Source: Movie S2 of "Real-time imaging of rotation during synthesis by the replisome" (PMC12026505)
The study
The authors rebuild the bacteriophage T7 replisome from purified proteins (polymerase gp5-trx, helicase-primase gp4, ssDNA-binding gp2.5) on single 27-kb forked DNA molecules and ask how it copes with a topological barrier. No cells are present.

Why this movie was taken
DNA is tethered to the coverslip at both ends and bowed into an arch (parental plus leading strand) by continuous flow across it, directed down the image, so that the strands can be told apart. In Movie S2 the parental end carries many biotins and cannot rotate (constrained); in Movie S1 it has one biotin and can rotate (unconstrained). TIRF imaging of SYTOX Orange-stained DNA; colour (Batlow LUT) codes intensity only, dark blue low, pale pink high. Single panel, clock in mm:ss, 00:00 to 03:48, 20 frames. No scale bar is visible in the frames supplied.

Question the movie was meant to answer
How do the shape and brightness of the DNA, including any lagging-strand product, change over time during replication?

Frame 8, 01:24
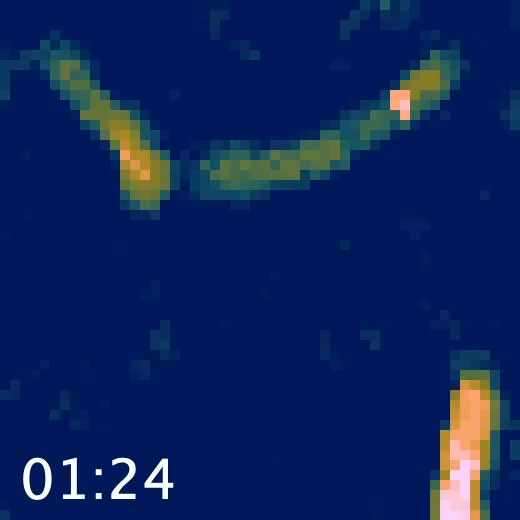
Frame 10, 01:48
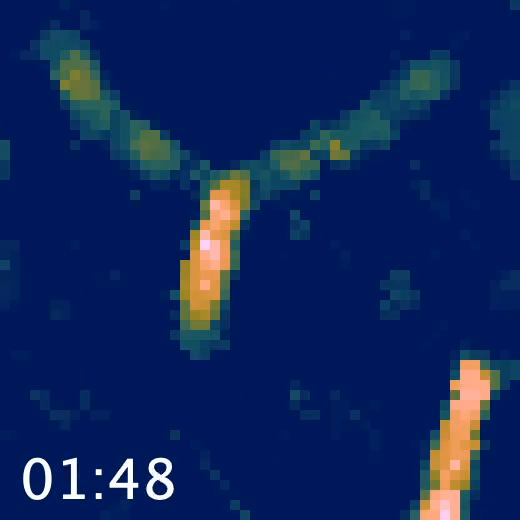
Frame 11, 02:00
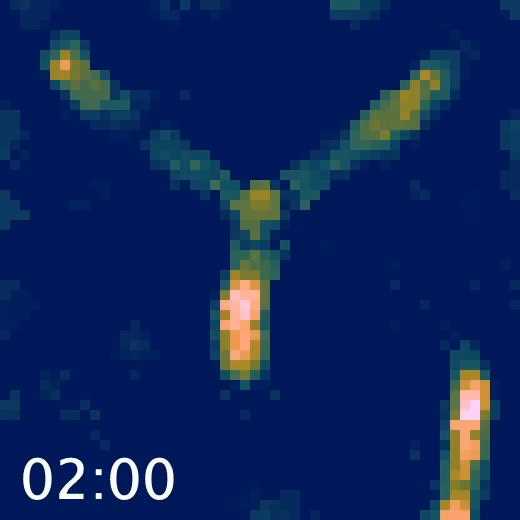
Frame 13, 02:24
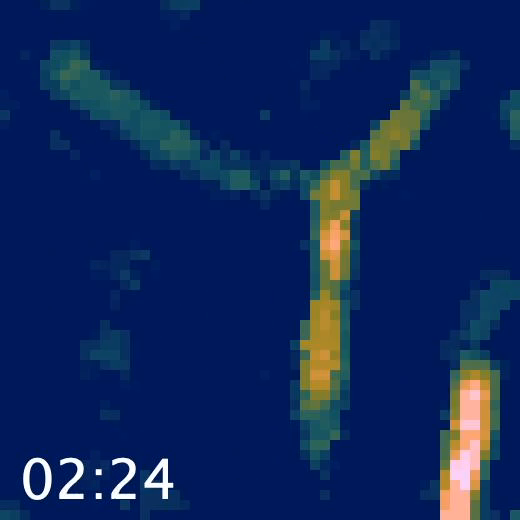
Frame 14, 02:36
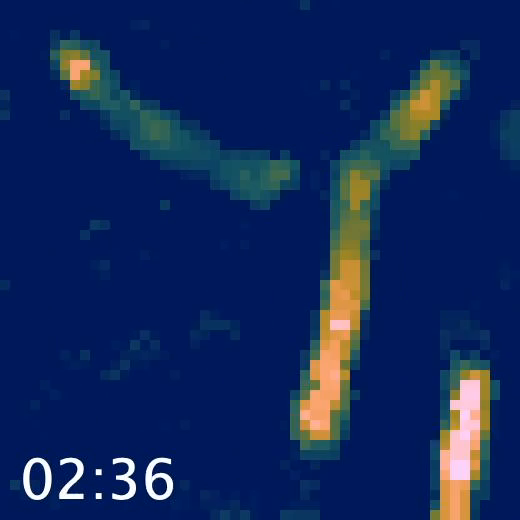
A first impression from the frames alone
SYTOX brightness seems to follow DNA direction: duplex along the flow is bright, duplex across it is dim. Seen: the tail and the separate DNA, both lying along the flow, are the brightest structures. The bottom of the bow, lying across the flow, is usually dim or interrupted. The parental arm tends to brighten as the advancing fork steepens it (02:24 to 03:00). Established: intercalated dyes sit with their transition dipoles nearly perpendicular to the helix axis, so polarized TIRF excitation makes brightness depend on DNA direction. Inference: this could help explain why the tail has about twice the leading arm's signal for the same copied length, without extra DNA or a lower height, and would mean tail signal cannot be read as product mass. It is not the whole story: the bottom of the bow is bright at 03:00, and at 03:48 two arms of similar slope differ strongly. Height, tension and free-end packing remain alternatives.

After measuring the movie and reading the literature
Bright DNA tail: direction effect not separable
New DNA trailing along the flow is brighter than the arch it grows from, but two movies cannot tell whether its direction, its slackness or its height above the glass is the cause.

A forked 27-kb DNA, held at both ends and bowed by flow, is copied by T7 replisomes; the lagging-strand duplex hangs as a free tail along the flow. The first reader proposed that polarised excitation makes DNA along the flow bright and DNA across it dim. The deciding tests (turning the polarisation or the flow, measuring height) cannot be run on two movies of two molecules, so the cause stays untested.

The bright tail is real. It exceeds the leading arm per length in 10 of 10 tail frames here and 5 of 6 in the second movie. In frames 10-18 the median is 2.6 per length and 2.1 in total; restoring the clipped baseline gives about 1.9 and 1.5.

Whether brightness follows direction inside an arm is unsettled. In this movie no set of arms shows a significant trend (means 0.10, 0.17 and -0.01). The test would detect a full effect in 88-100% of simulations but a 1.6-fold one in only 26-43%. In the second movie the parental arm does follow angle, in 9 of 11 frames (mean 0.50, p < 0.001), which speaks for the first reader. There, however, steep DNA is also DNA near the anchor, and distance fits slightly better; together they cannot be resolved. At a fixed place no significant link to angle was found, though angles varied little. Parental brightening beyond earlier levels appears in 1 of 9 frames here and in both steep frames of the second movie.

Other causes are plainly at work. In one frame of the second movie vertical tail and neighbour are as dim as an arch. The authors' forces, at most 0.22 pN on the tail against 1.27 pN on the arch, imply about 1.3-fold denser packing (inference). Yet the tip brightening that slackness predicts occurs in only 4 of 10 frames, and packing cannot raise total signal. Height was not measured.

SYTOX Orange dipoles are known to lie across DNA (PMC6795901), so the principle is not new; what would be new is its size in this assay. Tension-enhanced binding (PMC4557362) would dim the tail. The source shows the contrast in Fig. 3B, S4 and S6 without analysing it. Its transverse-flow rates come from lengths, so they are not exposed.

Verdict: a real tail-arm contrast. Direction as the main cause is unlikely (about 10%); a partial role (about 35%) is neither shown nor excluded.

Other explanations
1. Direction (dipole orientation) as partial contributor: ~35%. For: SYTOX Orange dipoles lie across DNA (PMC6795901); movie 2 arms correlate in 9 of 11 frames, implied ratio 2.43 (1.51-3.74) if distance is ignored; both steep parental frames in movie 2 are bright; late Fig. S4 frames look alike by eye; it could fill the leftover total ratio. Against: main shows no significant trend in 3 of 3 sets; no effect at fixed place; distance explains movie 2 as well. The main null has poor power for 1.6x or less. Excitation polarisation is not stated in the Methods passages read.

2. Direction as the main cause: ~10%. Against: main's power for a 2.6x effect was 88-100% and no set was significant; dim vertical DNA in movie 2 frame 14. For: movie 2 alone would allow it (CI reaches 3.74).

3. Tension-enhanced dye binding (PMC4557362): could brighten a steep parental arm but predicts a dimmer slack tail. Cannot explain the main contrast.

4. Wrapped product on the movie 2 parental arm: possible for frames 14-15; not tested.

5. Extra DNA in the tail: <5%, not directly excluded.

6. Display clipping alone: rejected; ~1.9x per length remains.

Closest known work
Nearest opened: PMC6795901 (passages), polarised SIM of SYTOX Orange on lambda DNA; dipoles within 3.85 deg of the filament normal. Same dye and principle; differs in coverslip-stretched DNA, controlled polarisation, no replication. What would be left as new is only the size of this effect in transverse-flow replication TIRF, which these movies do not establish.

PMC4557362 (passages): SYTOX Orange among dyes binding more under tension; optical tweezers; opposite sign for a slack tail.

PMC12377632 (passages): tethered DNA in shear flow, low mean height of the free end; no dye brightness against angle.

PMC12757025 (published version, passages): same experiment and forces; no brightness-angle analysis found.

PMC5831119 (abstract only): TIRF needs DNA stretched laterally along the surface.

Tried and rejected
- Angle trend in main: 0 of 3 sets significant, but weak power below 2x.
- Angle trend in movie 2: significant, collinear with anchor distance, joint fit unresolved.
- Same place at changing angle: 0 of 8 tests in main; none in movie 2.
- Parental brightening matched by place: 1 of 9 frames above earlier range in main, 2 of 2 steep frames in movie 2.
- Tip brightening of the slack tail, expected from tension: 4 of 10 frames, so my own density account is not supported by it.
- Clipping as sole cause: rejected.
- Hanging vs wrapped product signal in movie 2: inconclusive, up to 79% of pixels saturated.
- Fig. S4 judged by eye only; figure files not available to scripts.

